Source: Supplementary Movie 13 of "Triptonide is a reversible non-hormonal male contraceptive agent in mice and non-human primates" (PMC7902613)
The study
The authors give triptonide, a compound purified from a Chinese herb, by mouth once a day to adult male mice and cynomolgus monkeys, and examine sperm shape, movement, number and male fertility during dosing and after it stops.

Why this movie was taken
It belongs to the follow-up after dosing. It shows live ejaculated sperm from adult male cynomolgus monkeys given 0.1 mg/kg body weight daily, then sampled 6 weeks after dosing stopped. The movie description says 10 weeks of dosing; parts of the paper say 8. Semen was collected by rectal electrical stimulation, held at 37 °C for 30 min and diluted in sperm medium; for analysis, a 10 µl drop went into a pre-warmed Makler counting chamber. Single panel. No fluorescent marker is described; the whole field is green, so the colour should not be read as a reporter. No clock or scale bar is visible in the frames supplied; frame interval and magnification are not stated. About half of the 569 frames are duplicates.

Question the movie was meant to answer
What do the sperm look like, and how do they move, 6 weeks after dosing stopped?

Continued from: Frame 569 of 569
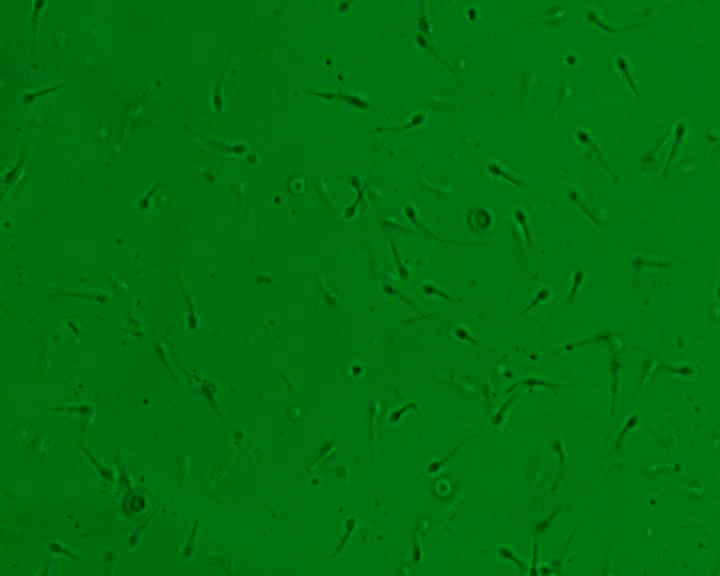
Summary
Each sperm's flagellum is driven by dynein motors that slide axonemal microtubules. A regular beat, passed through a straight neck to the head, carries the cell forward. Followed frame by frame, typical swimmers go head-first on nearly straight paths, about seven head lengths every ten frames, from the first frames to frame 569. Round cells without flagella moved far less, so the sperm were propelling themselves. Speeds varied: some sperm advanced at about a third of that pace (frames 133–151 and 174–191), and one leaving the ringed round cell (frames 193–262) at less than a tenth. Only a handful of sperm per field stayed in place. Several of these still drifted by up to about a visible length while marks on the glass stayed fixed, so those cells were not firmly stuck. Groups kept forming and clearing, which argues against lasting agglutination. Round cells drifted in different directions, probably stirred by swimmers; at frames 124–130 the ringed cell moved backward past a sperm swimming by, as backflow from its tail would produce. Real elapsed time is unknown.

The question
Six weeks after dosing stopped, many sperm have oval heads, tails in line and vigorous forward movement, beside a minority that are stalled, slow or turning. The paper's companion movies give a rough comparison. Of the dark heads and bodies detected in a frame, about 97% stayed in place in the 8-week dosed movie, about 6% here, about 8% four weeks after dosing and about 5% in the 8-week vehicle movie. These counts include debris and one field each, but they put motility here close to the vehicle movie and far from the dosed one. This is consistent with recovered spermatid remodelling and flagellar function. It cannot show how complete recovery is: there is no pre-dose sample from the same animal and no scale or clock, and fine neck and tail defects are below what this image resolves. True speed, sperm concentration and fertility remain unmeasured here.

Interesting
One hooked sperm circled counterclockwise with little headway from frame 341 to the end, at roughly 90 frames per turn and with its tail bent to the same side throughout. Hooked sperm are also seen at frames 1–40 and 222–250, but whether these are the same cell is unknown. I am sure of the turning and unsure of its cause. A bent midpiece left from faulty remodelling, a calcium-driven asymmetric beat, or failure to roll about the long axis, which makes mouse sperm circle [PMC4354980], could explain it. High-speed flagellar tracking, altered calcium and electron microscopy, with control males, would test it.

One thick, short-tailed cell flexed and pivoted near one place from about frame 80 to 345, probably the same cell throughout. It could be a tethered sperm with a folded tail or retained cytoplasm; confidence is low. Higher-magnification imaging with membrane and mitochondrial dyes would distinguish these from two joined cells.

Tail-less round cells persist among the sperm. They are also present in the 4-week recovery movie and were not obvious in the vehicle frames compared. They could be leukocytes or prematurely shed germ cells, the latter suggesting incomplete recovery of the seminiferous epithelium. I am sure they lack visible flagella, but not of their identity. Staining for CD45, germ-cell markers and DNA content, before, during and after dosing, would test this.

